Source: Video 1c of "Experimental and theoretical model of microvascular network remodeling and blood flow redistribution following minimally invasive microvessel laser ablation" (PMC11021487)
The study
The authors use a multiphoton laser to cut selected arteries and veins in the skin of living mice, seen through a dorsal skinfold window chamber, and follow blood flow and vessel diameter for up to 30 days. They also build a computer model of network flow.

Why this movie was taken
It is one of a series of intravital recordings of the same ablation site on different days. In Region 1 an artery and vein pair was ablated. The mice are αSMA-DsRed/Tie2-GFP (FVB). Most of the view is bright-field, where blood is red; brown tissue marks the ablation scar. A and V presumably label artery and vein; a yellow arrowhead is added. Toward the end the microscope is said to switch to the DsRed channel (smooth muscle cells). The field may move or change during the movie. Time interval and scale are not given.

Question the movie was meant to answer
Is there blood flow in the vessels around the ablation site on this day, in which direction, and does it change during the recording?

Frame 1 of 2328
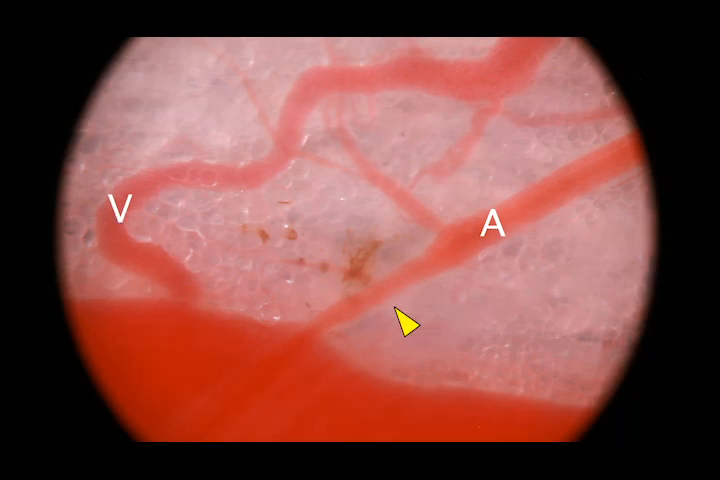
This is living mouse skin seen from its deep side, where a paired arteriole and venule run across a honeycomb of fat cells. Arterial pressure drives red cells outward through muscular, αSMA-positive vessels into capillaries, and thinner-walled veins drain them. Haemoglobin in the red cells supplies the contrast here. Cutting an artery-vein pair forces blood to find other routes. Altered wall shear and pressure can then widen, lengthen or reopen vessels, and the recording asks which segments carry flow on this day, probably day 23, and in which direction.

The artery is now a continuous, blood-filled channel past the brown scar, with no gap at the arrowhead. On day 6, in the authors' earlier recording of this site, it was interrupted here, so it has reconnected. The reconnected neck is still little more than half as wide as the labelled distal segment beyond the side branch, probably because the repair is young, though lower local pressure or muscle tone could add to it. The other vein is wide and tortuous and loops around the scar into a very broad, blood-filled vessel. That vessel is a large vein, labelled as such in the earlier recordings, and the artery crosses it. A filled lumen does not prove perfusion, so flow and direction are open in this single frame.

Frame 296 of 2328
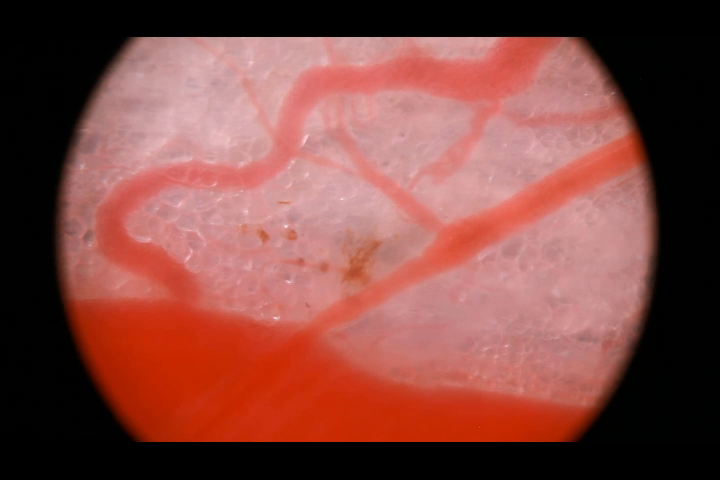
Blood is moving through the network, although the vessels' outlines hold still. In the side branch, red-cell texture travels steadily away from the artery, about ten artery widths per hundred frames, so the artery is supplying the tissue beyond that branch. The looping vein carries blood at a similar pace from its far end around the scar and into the large vein, which makes it a working drainage route around the injury. The short tributary creeps into this vein about ten times more slowly, its bands of denser and paler blood sliding along intact. The fat beside these vessels shows no such travel, so this is not tissue motion.

The artery itself cannot be followed. Its blood keeps no recognisable texture from one sampled frame to the next, which fits fast flow but could also be poor contrast in a thick column, so the direction past the scar stays open.

Artery and vein hold a steady calibre, with no vasomotion or spasm. The narrow neck neither relaxes nor tightens, which favours a lasting structural difference, although sustained tone remains possible.

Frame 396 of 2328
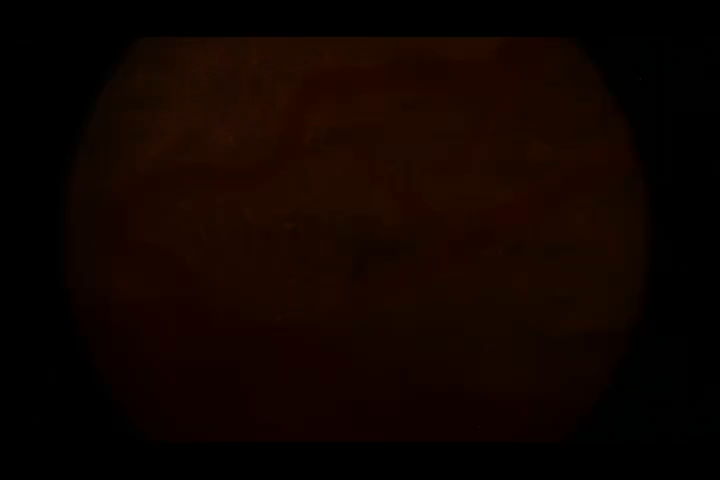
The flow pattern continues unchanged until the bright-field light is lost. Blood still leaves the artery through the side branch, the looping vein still drains into the large vein and the tributary still creeps toward it, while artery and vein keep their calibre. In the artery, a weak signal is compatible with fast movement from the distal end past the junction toward the large vein. It is barely above chance, so I do not count it as a measured direction.

The sudden darkness affects fat and vessels alike, so it is a change of illumination or an edited fade and not emptying or loss of perfusion. In what little light remains, the looping vein is still traceable as a darker course through the fat, because haemoglobin absorbs more light than the surrounding tissue. If this is the start of the switch to DsRed, the arterial wall should stand out through its αSMA-positive muscle cells. No such wall pattern is distinct yet.

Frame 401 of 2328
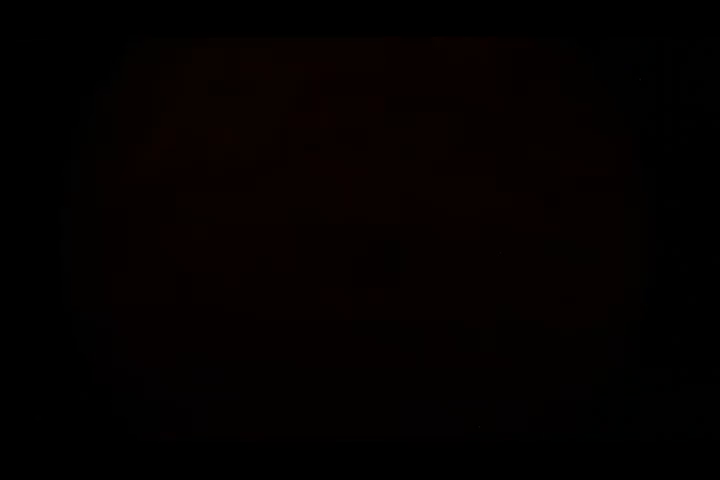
The tissue shows no readable biological change here, because the remaining bright-field light fades almost completely within a few frames. The looping vein, still traceable as an absorbing course in the previous frame, can no longer be followed with confidence. Vessels and fat disappear together, so this is loss of illumination or an edited fade, and not vessels emptying or constricting.

The αSMA-DsRed reporter has not appeared yet. Muscle-wrapped arterial walls would be expected to stand out as paired edges or banded tubes, and none is visible. That is compatible with a switch to fluorescence that is not yet complete, so it says nothing about muscle coverage of the narrowed arterial neck.

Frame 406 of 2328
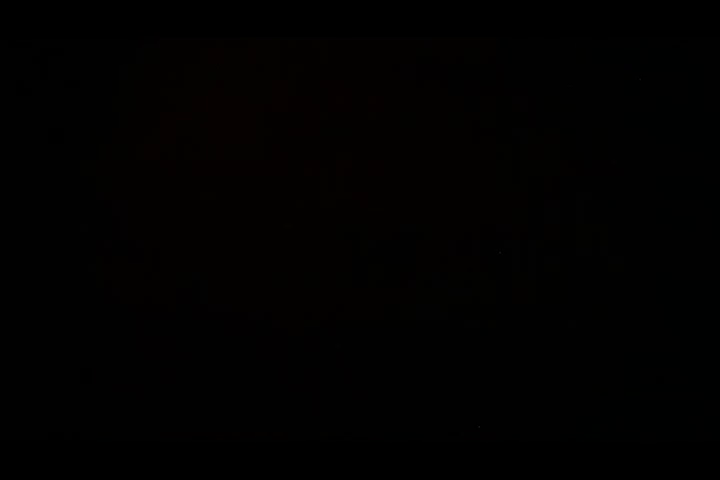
The tissue gives no readable biological change here. The last light from the skin fades, and artery, veins and fat can no longer be told apart. The patches that remain after brightening are compression blocks that follow no vessel, so they show neither moving red cells nor a change in calibre.

The arterial muscle still shows no αSMA-DsRed signal as paired wall edges or a banded tube. A few isolated points begin to appear as the skin's light goes. They are too small and too scattered for labelled cells and are probably camera hot pixels, which suggests that a second, dark recording made at a more sensitive setting is being faded in. A switch to fluorescence is therefore likely, but muscle coverage of the narrowed arterial neck cannot be judged yet.

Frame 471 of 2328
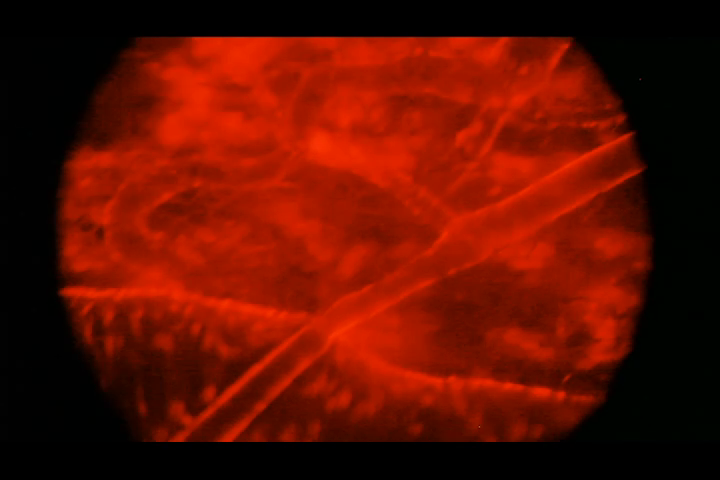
The artery is wrapped in αSMA-positive smooth muscle through its reconnected neck. The view has switched to DsRed, and paired wall lines run without an obvious gap from the wide distal segment, past its side branch, along the scar and across the large vein. Since this stretch had been interrupted on day 6 in the authors' earlier recording, muscle has been rebuilt across it. The narrowing remains, but the label marks muscle and cannot separate active tone from smaller structural size.

The looping vein has broader, dimmer edges, which could mean sparser muscle, but out-of-focus haze contributes.

The large vein has a sharp αSMA-rich margin with short separate strokes inside, many lying across its course. They look like patchy, roughly circumferential muscle cells on its wall, a looser coat than the artery's continuous lines.

DsRed reports walls and not red cells, so the flow seen in the side branch and looping vein cannot be followed here.

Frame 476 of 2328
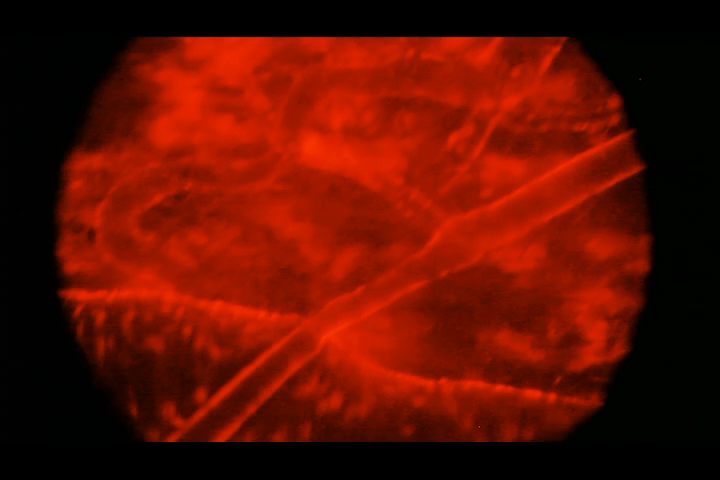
The vessels hold steady over these few frames. The artery keeps its paired αSMA-positive walls and its narrow neck, and the looping vein keeps its width, so there is no visible contraction or dilation of smooth muscle. Artery, veins and surrounding fat instead shift sideways together by a small amount while fixed camera spots stay put, so the skin has moved relative to the camera, through breathing, animal movement or a stage adjustment.

The large vein's short αSMA-rich strokes travel with its margin and keep their spacing, as expected for muscle cells anchored in its wall and not for material carried by its blood.

The displacement is shared tissue motion, so it must not be read as flow, which this marker cannot report.

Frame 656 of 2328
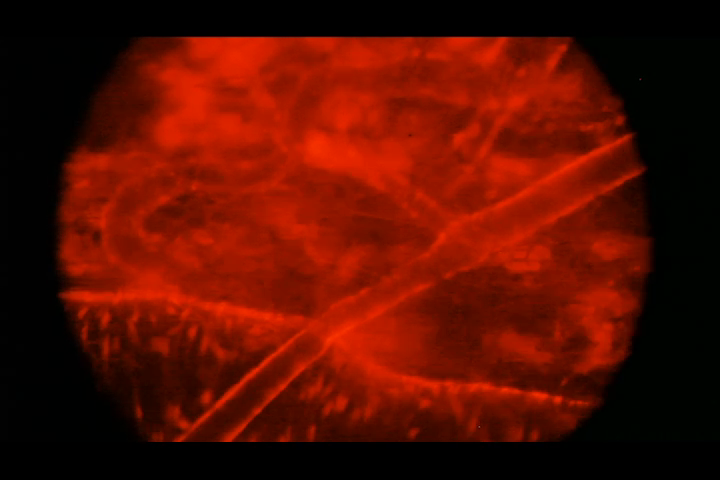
The arterial muscle coat shows no contraction or dilation. Its paired αSMA-positive walls keep their spacing in the wide distal segment, in the narrow neck and where the artery crosses the large vein. Walls sharpen and blur at different times as focus moves through the tissue, which exposes the network's depth without any change in the cells.

When the looping vein and side branch are sharp, the crossing artery and the large vein's short αSMA-rich strokes blur; these sharpen again later. The large vein's margin can stay crisp while its strokes defocus, so the strokes lie on a curved wall above or below the margin, as patchy muscle on a wide tube would.

The looping vein's edges become thin and distinct in focus, so their earlier dimness is weak evidence for sparse muscle. The side branch is muscle-lined from its junction with the artery, so it is an arteriole, in keeping with the outflow seen through it in bright-field.

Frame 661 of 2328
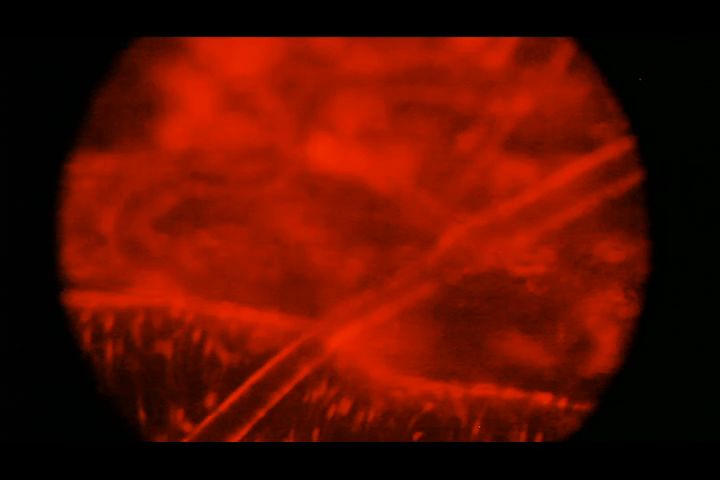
The arterial muscle is not contracting here. The walls of the wide distal segment seem to thicken and crowd the lumen, but their centrelines keep about the same spacing. The side branch and looping vein blur with them, so the focal plane has moved to another depth within a few frames.

This adds to the picture of the vessels' depth. The αSMA-rich strokes of the large vein sharpen while its margin softens, so the strokes sit at a different level from the edge, as expected for muscle cells on the curved face of a wide vein. The artery is crispest where it crosses this vein, so the crossing part lies near the strokes' level and the distal part somewhat away from it. Probably the artery bends around the bulging vein, but focus alone cannot say which lies on top.

The crossing segment is muscle-lined on both sides and wider than the neck beside the scar, though still narrower than the distal segment.

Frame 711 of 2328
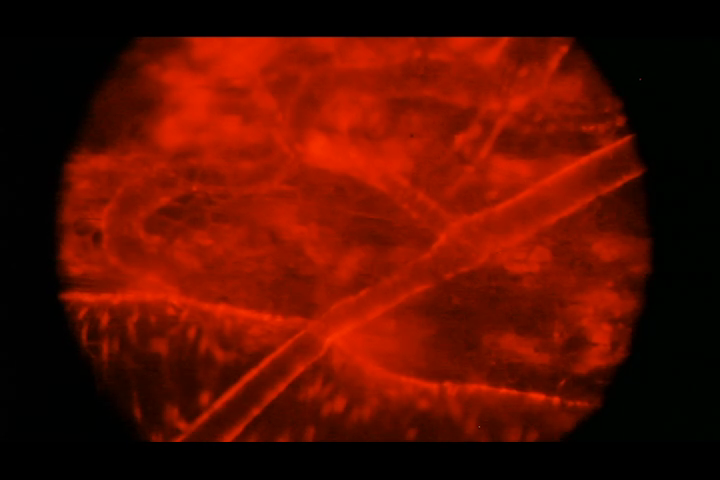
The arterial muscle holds steady. The walls of the wide distal segment, which seemed to swell, return to thin paired lines at the same spacing as soon as focus shifts back, so their thickening was blur and not contraction. The looping vein, side branch and large vein's margin sharpen with them while the short αSMA-rich strokes soften, which again places muscle at several depths on a curved venous wall. The crossing artery stays fairly distinct at both focal levels, so it does not lie far from the plane of the distal segment.

The artery is narrowest between its side branch and the large vein's margin, where its walls are about 60% as far apart as in the distal segment, and wider again where it crosses the vein. The narrowing is therefore a local neck and not a continuous taper. Its place beside the scar fits an incompletely widened reconnection, although sustained tone or deformation against the vein could contribute.

A second vessel with αSMA-positive walls approaches the branch point, possibly another muscular route, though its connection is unclear. DsRed does not show perfusion or its direction.

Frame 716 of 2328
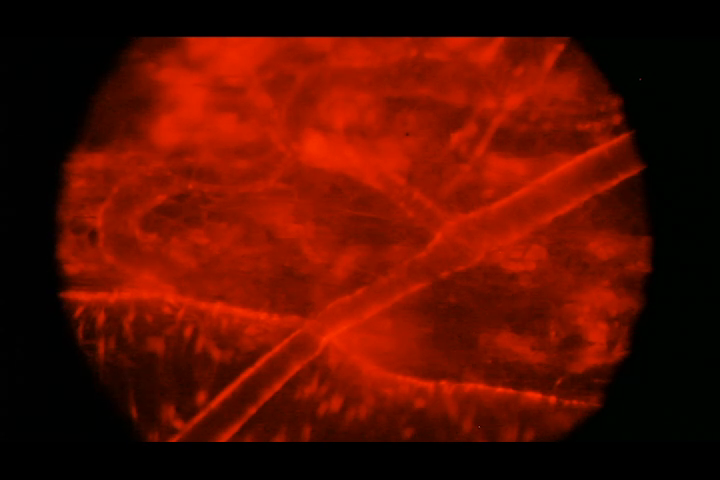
The arterial muscle shows no measurable contraction or dilation. Artery, side branch and looping vein shift sideways together by a small amount while the fixed camera spots stay put, so the skin has again moved relative to the camera, probably through breathing, animal movement or a stage adjustment. Along the artery, the αSMA-positive walls are displaced with little change in their spacing, whereas active constriction would bring them together.

The lower wall of the wide distal segment becomes a crisper line without moving appreciably toward its partner, so a slight focus change explains it better than added muscle or altered tone. The neck beside the scar persists through both the shift and the refocusing, which fits incomplete remodelling or sustained tone but does not separate them.

The second muscle-lined vessel still fades before reaching the branch point, so its connection remains uncertain. The shared displacement is tissue motion and not blood flow, which DsRed does not report.

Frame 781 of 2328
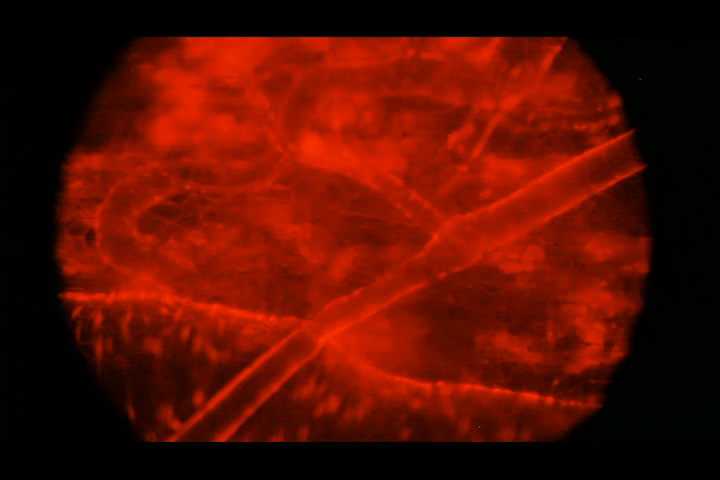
The vessels hold their calibre, with no sign of vasomotion: the artery keeps its αSMA-positive wall spacing and its narrow neck while it drifts slightly sideways with the looping vein and side branch, as shared tissue movement would produce.

A small focus change brings out more of the network's muscle. The side branch's walls sharpen into a beaded pair, with faint cross-bands near the artery, probably smooth muscle cells wrapped around a small arteriole. The fat cells inside the venous loop sharpen too, so the clearer muscle is not new recruitment. A fine αSMA-lined vessel also becomes clearer where it nears the loop's upper limb. It could be a tributary or merely cross at another depth.

In the large vein, many αSMA-rich strokes stay fixed in pattern and run roughly across the margin, as patchy circumferential muscle would. No red cells can be followed in this channel, so whether flow has changed since the bright-field view is unknown.

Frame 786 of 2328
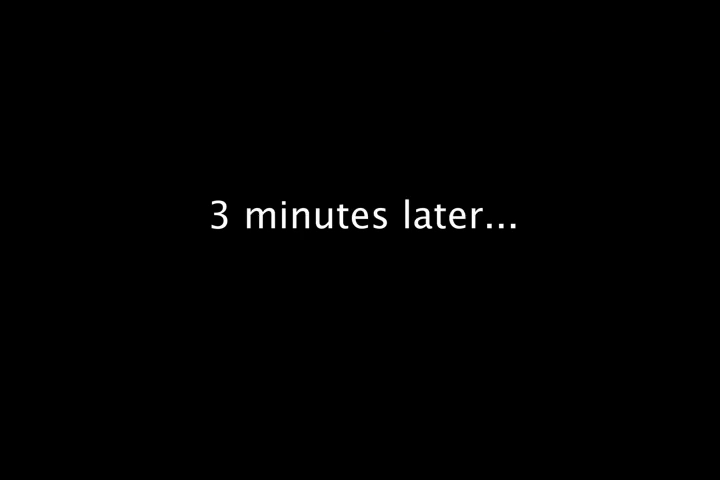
The vessels go unobserved here: the recording cuts to a card reading "3 minutes later...", so no change in muscle, calibre or perfusion can be read from this interval. The last views left the artery with continuous αSMA-positive walls and a neck beside the scar, and blood leaving through its side branch.

The gap matters because of what can change within it. In other small arteries, smooth muscle can constrict or relax within seconds to minutes, and flow in a collateral segment can stop or reverse as pressures shift. Building new wall or adding muscle takes days. If the neck differs clearly when the tissue returns, tone, pressure or deformation would explain it better than remodelling; if it persists, sustained tone and structural narrowing both remain possible. The authors probably resumed recording to follow a short-term change in flow, but that is a guess.

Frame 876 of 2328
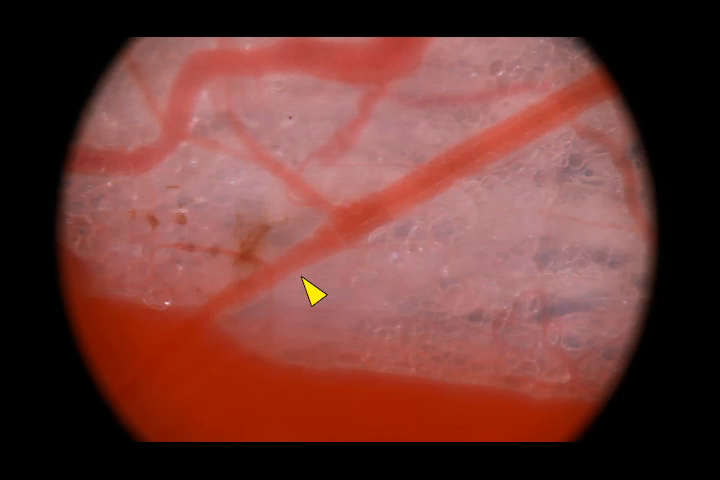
The artery has come through the unseen three minutes open and blood-filled, with the neck beside the scar still present and its calibre and that of the distal segment within a few percent of before. A spasm lasting seconds is therefore less likely, leaving incomplete remodelling, sustained muscle tone or deformation near the large vein. The looping vein and side branch are filled too, so none of the larger routes around the scar has visibly emptied or collapsed.

Haemoglobin supplies the contrast again, so the view now shows blood and not muscle. In the wide distal artery, blood forms a denser central band with paler margins and faint lengthwise streaks. Moving red cells can look like this, as they crowd toward the axis and leave a plasma-rich edge, but a rounded tube is also thickest at its centre, and wall texture could add streaks.

A fine blood-filled vessel reaches the brown scar, perhaps a small surviving or regrown branch. This first view after the gap cannot by itself show movement.

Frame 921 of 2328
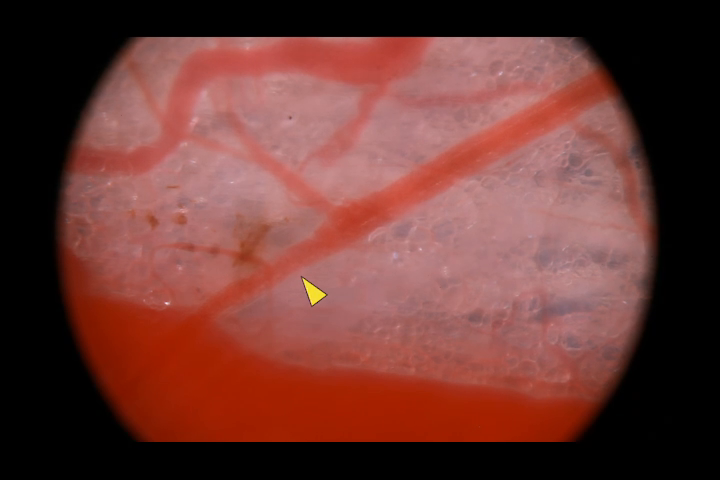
Two opposing streams meet inside the artery. In the wide distal segment, red-cell texture runs from the fork end toward the side branch, about six artery widths per hundred frames. In the reconnected neck, texture runs the other way, from the large vein past the scar toward the same junction, at only one to two widths per hundred frames. The restored supply is therefore sluggish, while collateral blood fills the distal segment backward. Both streams must leave through the side branch, the only large outlet between them. The fat beside them does not travel, so this is blood and not tissue motion.

Calibres stay constant and the neck neither relaxes nor tightens, so the stand-off does not come from visible vasomotion here; it probably reflects nearly matched pressures at the two ends.

The fine vessel at the scar carries small dark swellings that stay in the same places, so they are not red-cell clumps being swept along. They are probably pigment left by old bleeding or laser injury, or stalled blood, which makes a perfused regrown branch less secure.

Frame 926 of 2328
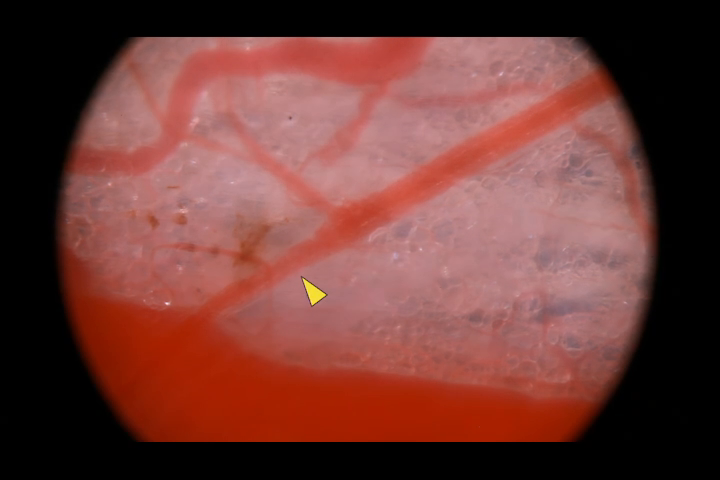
The two arterial streams keep converging over these few frames: collateral blood comes backward down the distal segment, and a slower stream passes the scar toward the side branch. The mottling in the distal artery and near its branch point is red-cell texture being carried along, since the surrounding fat stays in place.

The artery, its side branch and the looping vein stay filled at the same calibre, and the neck persists, so there is no sign of muscle constricting or of a route losing its blood. The dark swellings along the fine vessel at the scar keep their positions and spacing, which again fits fixed pigment or stalled blood and not red-cell clumps in transit. The artery remains faintly visible where it crosses the large vein.

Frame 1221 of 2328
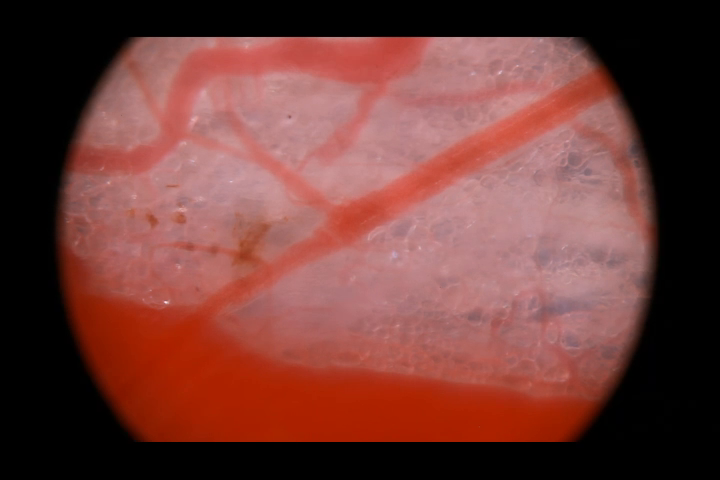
The two arterial streams push against each other, and the balance shifts. The neck's stream first speeds up to about four artery widths per hundred frames, then slows and comes almost to rest about a hundred frames before the end of this interval, with its texture drifting back very slightly before it starts forward again. During that pause the collateral stream in the distal segment is at its fastest, near seven widths per hundred frames. The restored supply is thus being held up by pressure from downstream.

The pale streak across the junction is probably the plasma-rich boundary where the streams meet before turning into the side branch. It is displaced into the neck as the neck's stream stalls, so it is not a fixed wall feature.

Calibres hold and no route shuts down, so visible vasomotion does not explain the change. Midway, fat beside the venous loop sharpens while the fine vessel at the scar nearly disappears, then returns; that is a passing focus change. Its dark swellings stay put, consistent with fixed pigment or stalled blood.

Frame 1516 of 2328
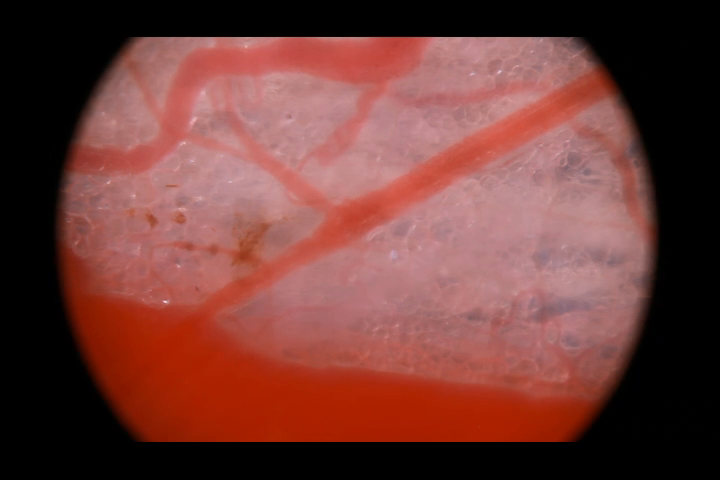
The restored supply gains on the collateral stream, though in surges. Blood in the neck speeds up to about four artery widths per hundred frames, slackens to between one and two, then climbs to about six by the end, always toward the side branch. The collateral stream in the distal segment does the opposite: it eases, recovers while the neck slackens, then slows to between three and four widths per hundred frames. The pale boundary between them moves out of the neck toward the side branch, which is why the streak seen earlier is now replaced by denser blood. Such reciprocal swings are expected when two nearly matched pressures share one outlet.

Calibres stay steady, so the driving change probably lies upstream or downstream of the view and not in visible arterial muscle here. The short tributary shows denser patches separated by pale bands, which slide slowly into the looping vein. Late in the interval some fat blurs and clears, a passing focus change that does not alter these directions.

